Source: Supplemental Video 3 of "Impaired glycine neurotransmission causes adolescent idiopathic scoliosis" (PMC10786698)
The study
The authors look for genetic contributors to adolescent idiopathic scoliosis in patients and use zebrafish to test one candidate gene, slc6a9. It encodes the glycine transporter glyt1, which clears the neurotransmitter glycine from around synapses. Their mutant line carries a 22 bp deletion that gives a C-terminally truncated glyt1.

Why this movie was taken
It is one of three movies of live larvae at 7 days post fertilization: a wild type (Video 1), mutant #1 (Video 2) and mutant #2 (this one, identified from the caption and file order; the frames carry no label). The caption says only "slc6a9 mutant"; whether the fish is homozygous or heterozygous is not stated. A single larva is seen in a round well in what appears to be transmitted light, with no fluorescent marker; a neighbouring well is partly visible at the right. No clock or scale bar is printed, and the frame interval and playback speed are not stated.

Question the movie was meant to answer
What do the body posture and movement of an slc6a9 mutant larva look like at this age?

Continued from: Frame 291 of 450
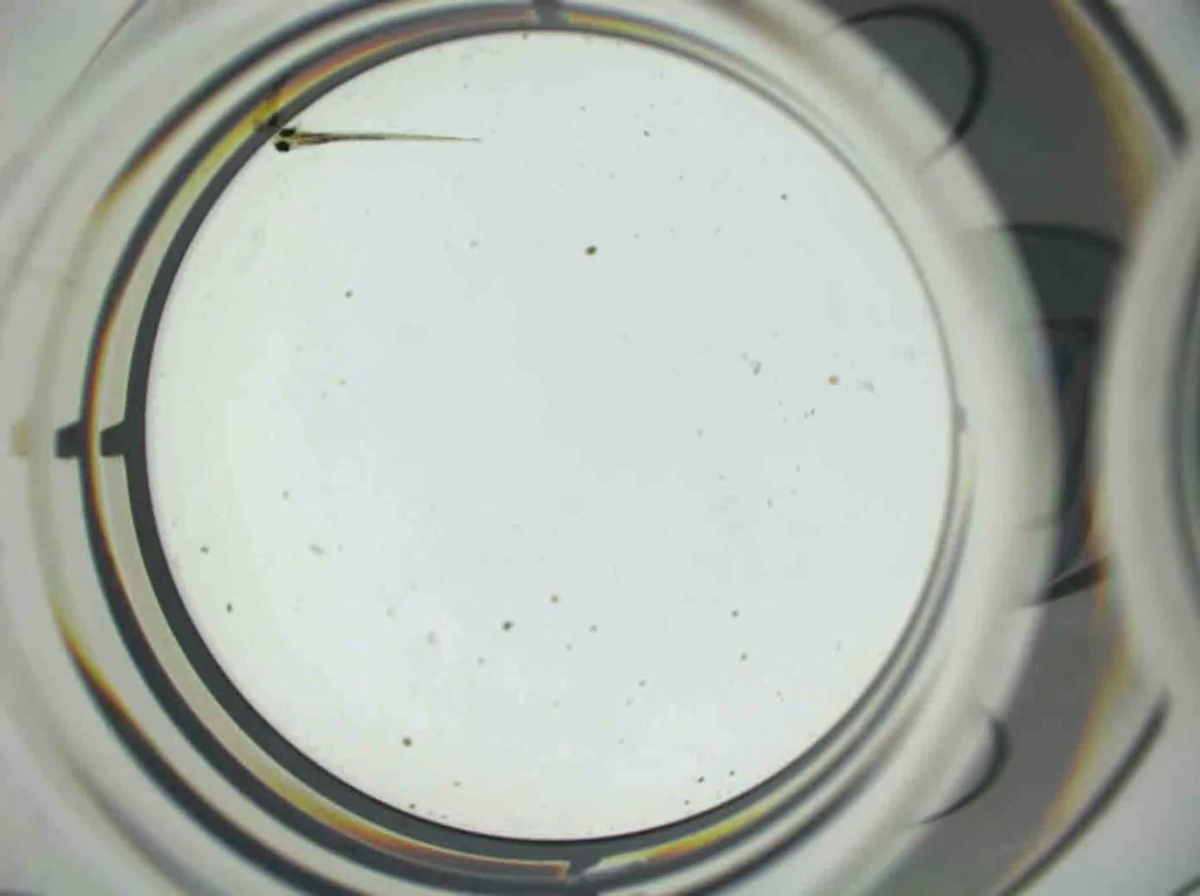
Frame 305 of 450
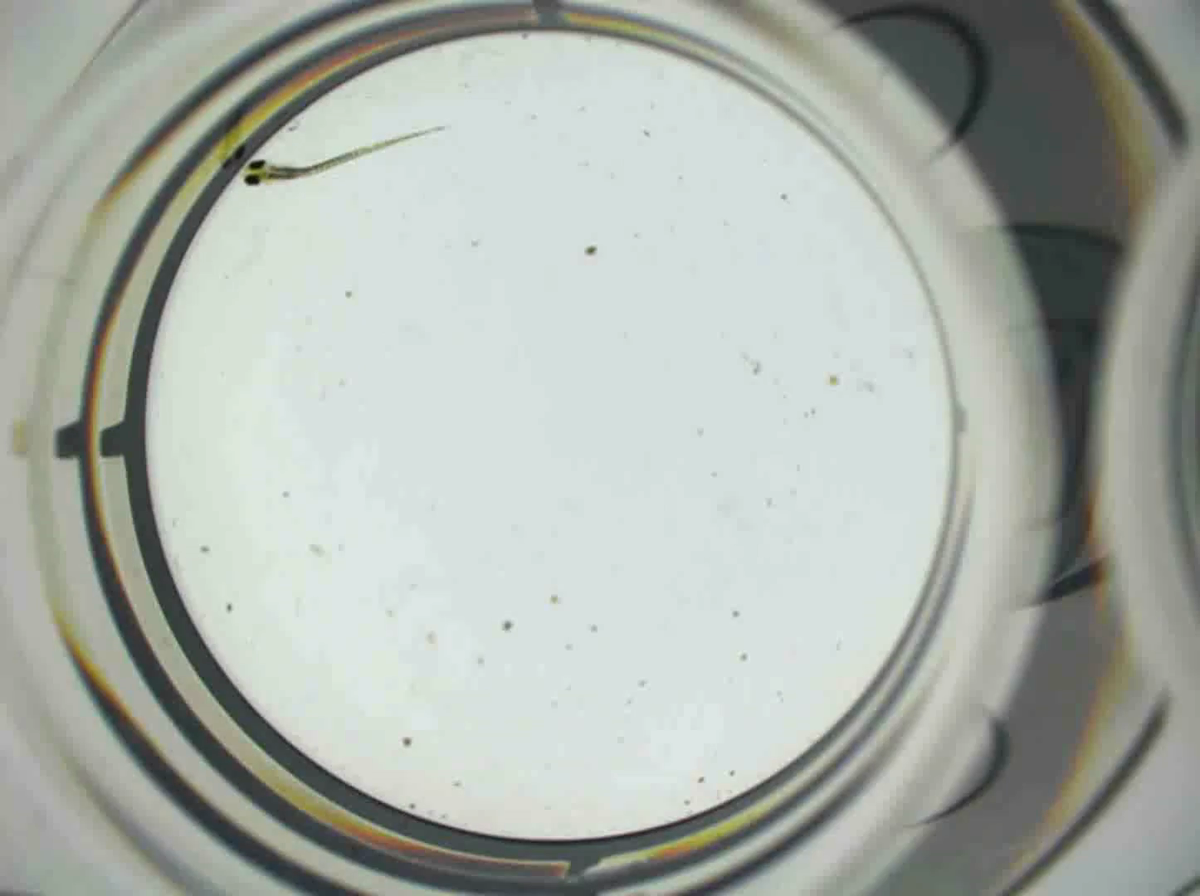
The larva ends its swim with a last weak tail beat and then, with the tail at rest, bends again behind the head. It slips forward about a fifth of a body length with the tail briefly blurred, and stops nearly straight. Over a few frames the head then turns toward the wall while the tail stays sharp and in place, and the bend holds through the rest. Slow muscle in the anterior trunk probably produces this turn and maintains it.

This answers the test set up by the reversal. The bend is now concave toward the wall, as in the first long rest, whereas those between the two reversals were concave toward the well centre, so it has stayed on the same side of the body throughout. Wall contact now looks less likely than a reversible, lateralized resting bias. Uneven glycine inhibition could cause that, but so could unequal muscle, ordinary side preference, or a vestibular correction for a persistent roll. The last gains some support because the two flanks of the trunk again come into view more evenly as the bend forms.

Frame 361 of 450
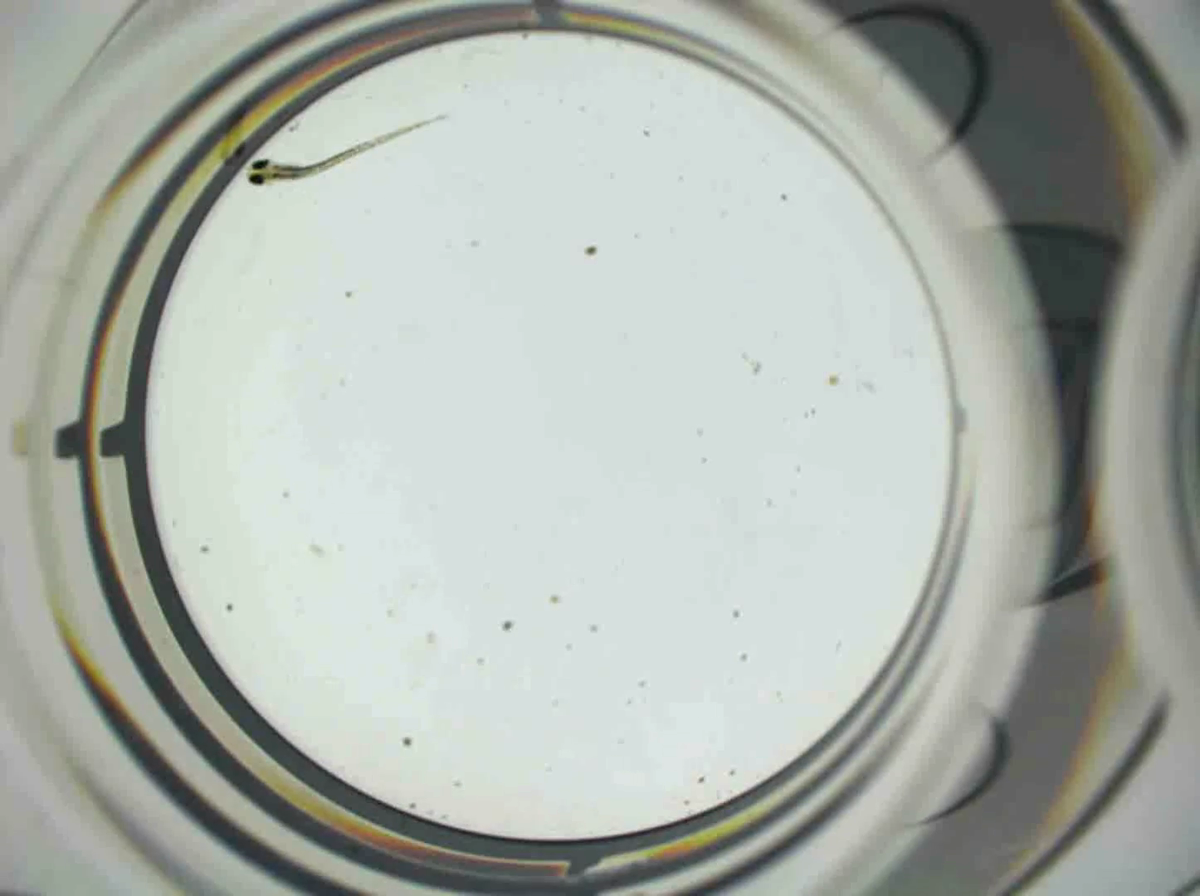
The larva stays in its long rest, and its anterior trunk holds the bend and slowly tightens it, so this posture is not simply relaxing between bouts. The head keeps its place beside the wall, easing back only very slightly. The sharp, straight tail drifts by a few degrees toward the wall, which is the concave side, gradually through the interval. No tail beat accompanies this, so sustained low-level contraction, perhaps of slow axial fibres behind the head, is more likely than renewed swim drive. Passive drift or unresolved fin strokes could contribute.

While the body is still, both eyes rotate together by about ten degrees, away from the concave side, hold there for some twenty frames, and then rotate back. Such paired, abrupt shifts are most likely conjugate saccades, which resting larvae use to scan their surroundings [PMC7618497]. Brainstem eye circuits are therefore active while the swim circuit is quiet, so excess glycine is not silencing this larva globally.

The bend stays on the same side of the body as in the earlier long rests. This is a continuation of the same rest, not another independent repeat, and it still cannot single out uneven glycine inhibition.

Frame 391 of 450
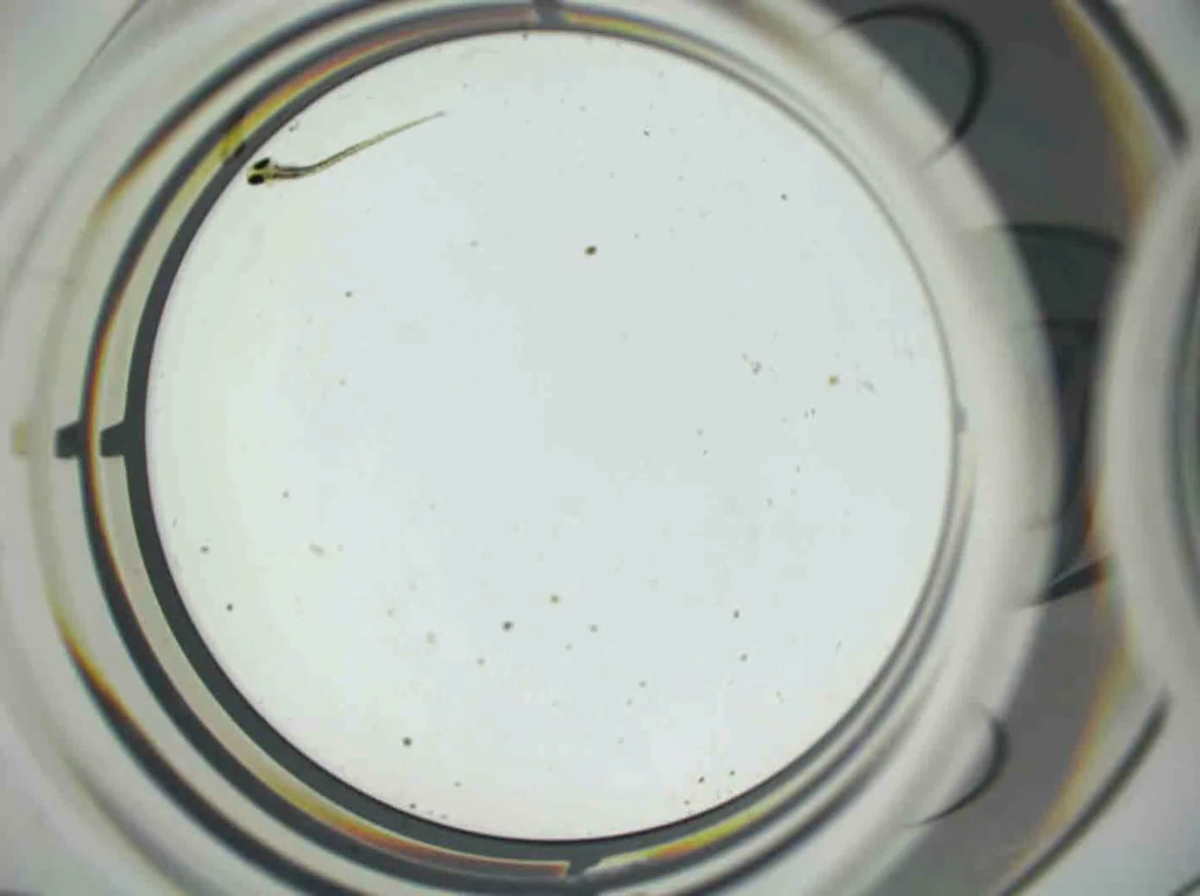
The larva keeps its body still and holds the anterior bend at almost the level it had reached, so the earlier tightening has nearly levelled off. The head, trunk and tail stay sharp and in place, with no sign of a swimming bout. Slow axial muscle on the concave side could maintain this posture at low cost, though passive support is not excluded.

Near the end, both eyes rotate together by about fifteen degrees while the trunk and tail barely move, the front edge of the wall-side eye turning toward the midline. Gaze therefore shifts away from the wall and from the concave side. The most likely cause is a conjugate saccade driven by the extraocular muscles, like those seen earlier in this rest. Larvae of this age normally make such saccades between swims, using brainstem circuits that can act without spinal swim drive. The resting larva is thus not globally silenced by inhibition, even while its swim circuit is quiet.

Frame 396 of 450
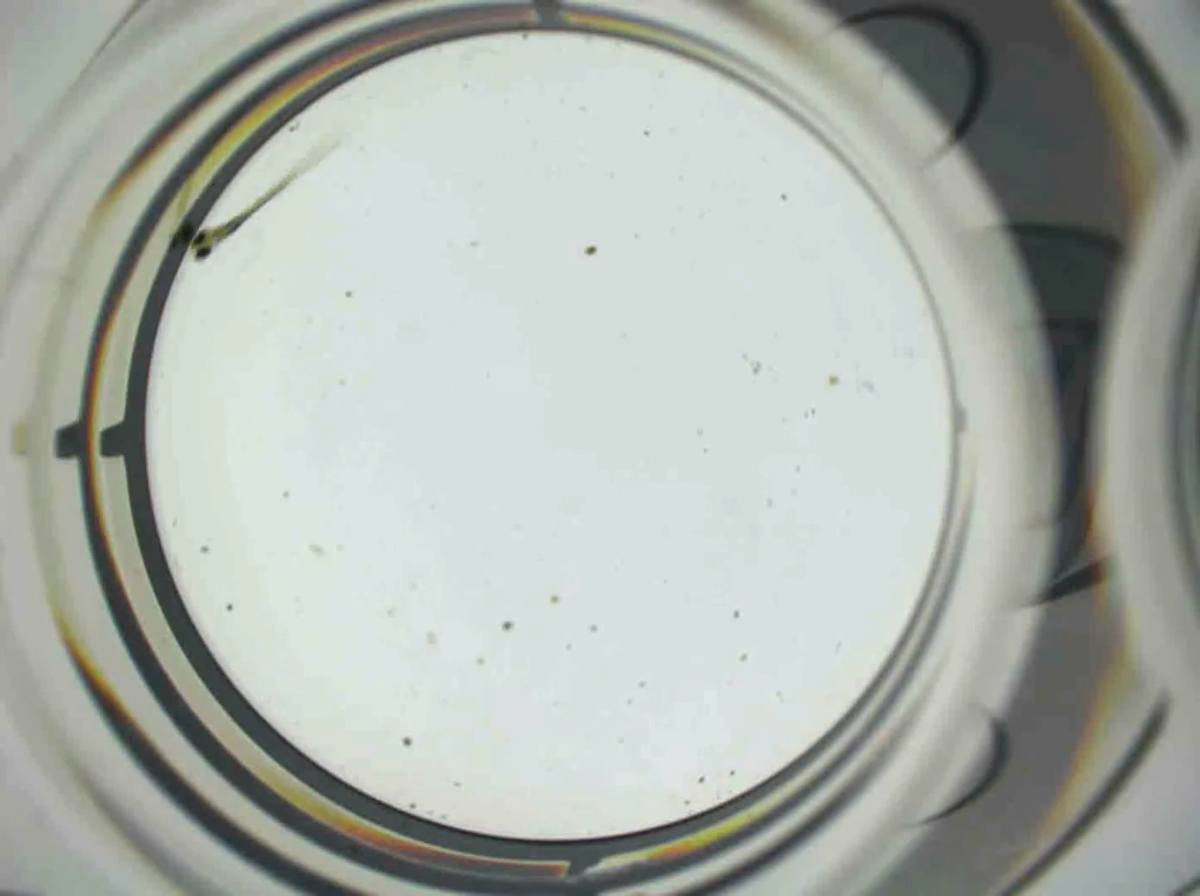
The larva ends its long rest with two weak swims, so its motor circuits override the held bend once more. In the first, the tail blurs toward its tip, the head slips forward about an eighth of a body length and turns away from the wall, and the bend eases. The tail then sharpens in a short hold, with a shallower bend still concave toward the wall, deepening slightly. The second swim carries it about a quarter body length along the wall and nearly straightens the trunk, with the tail still blurred.

Recruitment of axial muscle on the convex side probably straightens the body, with crossed glycine inhibition quieting the other. The residual bend on the same body side fits a resting bias that yields to stronger drive, but is no fresh test of it. The rotation of both eyes just before now looks like part of this bout's preparation: its direction matches the head turn, as it did before the bout that ended the earlier long rest. Larvae often couple conjugate saccades with turns in the same direction [PMC7618497].

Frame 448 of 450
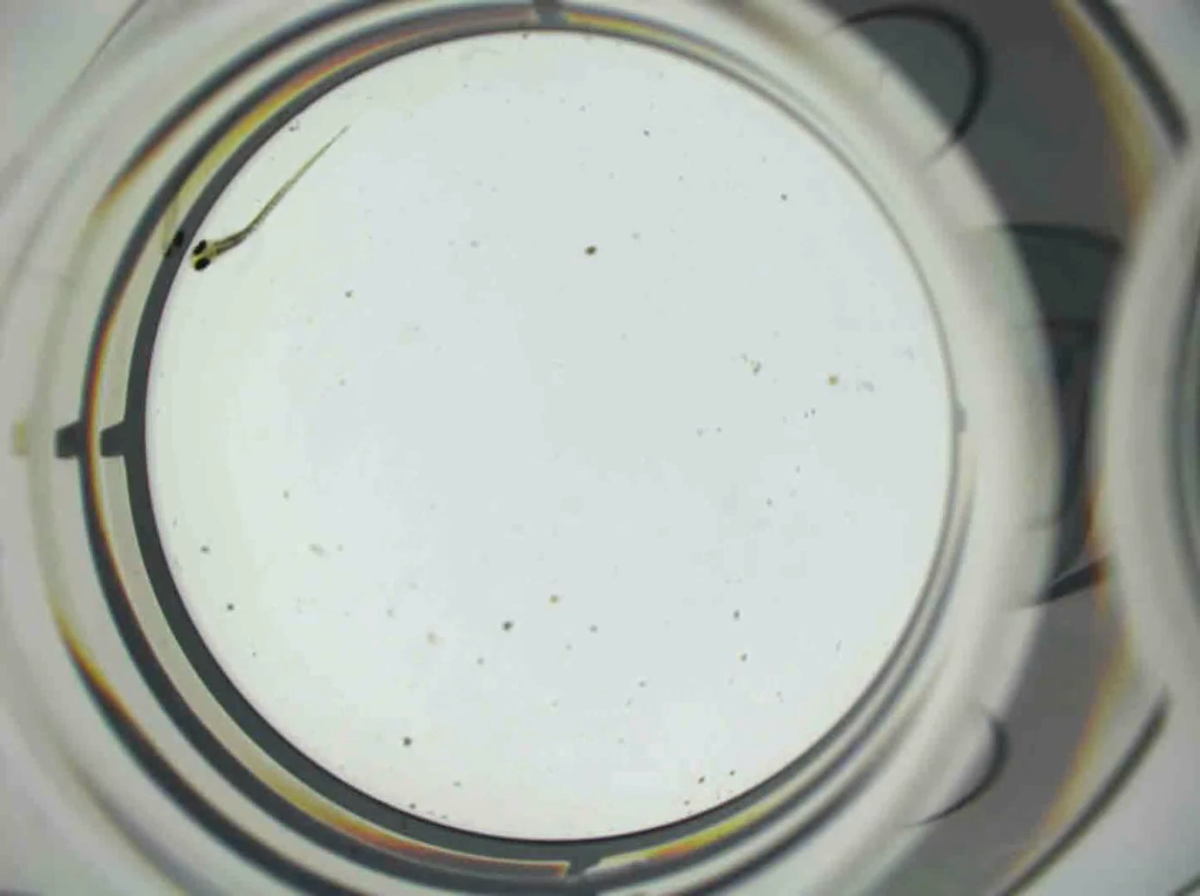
The larva settles after its weak swims and bends behind the head once more, so the straightening produced by swim drive does not last. It stops nearly straight, with a sharp tail, and holds that posture with only a slight curve. The anterior trunk then bows toward the well centre as the head turns toward the wall, while head and tail tip stay almost in place. No tail beat accompanies this, and the bend then holds nearly steady through the rest. Slow axial muscle on the concave side probably contracts and then keeps a constant tone.

This is a second repeat since the latest reversal, again on the same side of the body, which strengthens the case for a reversible, lateralized resting bias. The two flanks of the trunk come into view more evenly as the bend forms, as in the earlier long rests, so a vestibular correction for slight roll fits at least as well as uneven glycine inhibition. One larva of unknown zygosity cannot tie this posture to glyt1.

Both eyes rotate together toward the concave side once the bend has formed, and in the last frame they rotate back, away from it, by about fifteen degrees. In two earlier long rests a shift in that direction came just before a bout.

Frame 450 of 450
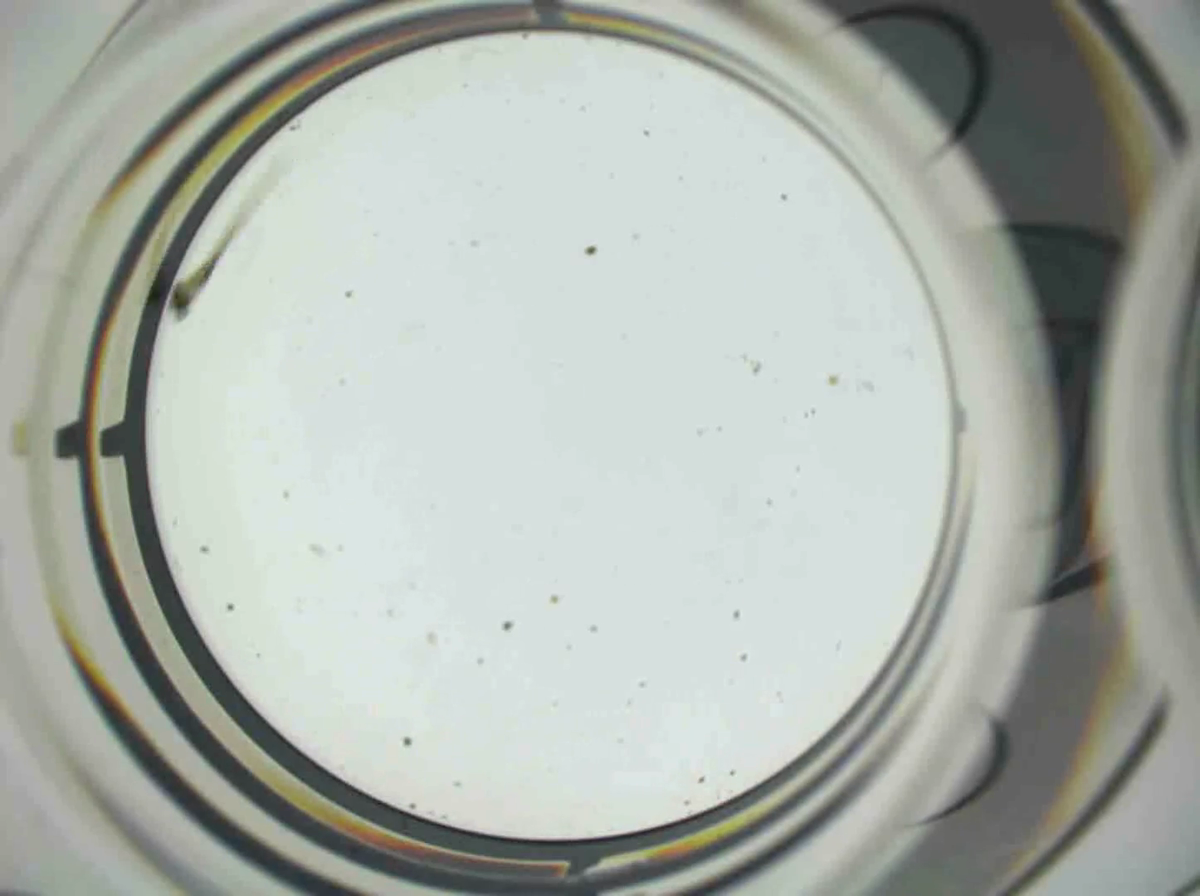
The larva breaks its rest with a new bout, so swim drive again overrides the anterior bend. The head first slips forward less than a tenth of a body length and turns away from the wall, while the tail curves toward the well centre. For that moment the body forms a shallow S, its front still concave toward the wall and its tail concave the other way. Opposite-side muscle is therefore probably active at different body levels, as in a travelling wave, although the front curve may be left over from the rest. The larva then advances to about a quarter of a body length, head and tail blurred and trunk nearly straight.

The movie ends mid-bout. This larva starts, steers and stops, so it is neither paralysed nor fixed in a sideways curve. Its repeated, reversible resting bend remains the most notable feature, but linking it to glycine clearance needs known genotypes, wild-type comparison and faster imaging.

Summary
The larva swims when hindbrain drive recruits spinal circuits; normally, crossed glycine inhibition quiets one side while axial muscles on the other contract. No clock or frame interval is given, so times are frame numbers. From 5 to 33 it advances along the wall in bouts, stops nearly straight, then slowly bends behind the head by 43 and holds the bend until 90. By 98 it has turned sharply, reversed direction and swum off, and it rests nearly straight by 117. It bends again late in the rest to 151. A longer rest follows, with the bend deepening from about 170 to 195 and holding until a bout eases it from 237. Bouts and another slow bend follow to 280. By 291 it reverses again. It bends at rest by 297, tightens slightly, and holds to 391. Weak swims straighten it by 396, the bend re-forms by 420, and a new bout opens it at 450. Propulsion, steering and stopping all work; the recurrent posture is probably sustained by slow axial muscle.

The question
The movie answers this partly. This larva keeps a roughly upright posture and swims in intermittent bouts with large turns to either side (90–92, 288–291). It is neither paralysed nor fixed in a sideways curve: its body is nearly straight at 5, 33 and 405. Its main notable posture is a reversible anterior bend at rest (43–90, 171–236, 297–391, 420–448), always toward the same body side where this could be judged.

The other two movies give a comparison, if their frame intervals match. The wild type moves in roughly half to two-thirds of frames and is never still for more than about ten, whereas this larva moves in about a fifth to a quarter and once goes about 95 frames without a bout. Mutant #1 also moves rarely and holds a bend almost throughout, but on the opposite body side. Where the wild type can be seen clearly at rest it looks straight, but its rests are too short, and too often behind the wall edge, to rule the bend out. Fewer bouts of normal form were also reported in other glyt1 mutants, at five days [PMC7862283]. With one larva per movie and unknown zygosity, cause cannot be assigned. Left-right alternation and dorsoventral curvature remain unresolved.

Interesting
First, the resting bend keeps its body side although the larva reverses twice around the well (34–90, 171–236 and 297–391), which makes wall contact a less likely cause. It forms slowly after swimming stops, and in three rests the trunk seems to roll toward upright as it forms. That resembles a righting reflex that bends the body near the swim bladder with slow-type muscle [PMC10006170]; a persistent roll, unequal muscle or uneven inhibition could make it last. I am confident of the pattern, but not of its cause; straight rests also occur. Side-view imaging with slow-muscle or motor-neuron recording, across genotyped siblings, would test this.

Second, both eyes rotate together in still larvae (208, 336, 357, 389, 420, 448), most likely conjugate saccades. Three of the shifts away from the bent side (236, 389, 448) come one to three frames before a bout in which the head turns the same way; the one at 336 has no bout. Brainstem circuits may couple gaze and steering, as described in other larvae [PMC7618497]. Confidence is good for the eye movements and moderate for the coupling; high-speed tracking of eyes and tail would test it.

Third, the larva stays near the wall throughout. This could be edge preference, possibly anxiety-like, or simply passive guidance by the curved wall after short bouts. The wild type and mutant #1 are also mostly near the wall, so it is not specific to this larva. Larger arenas of different shapes would separate these.

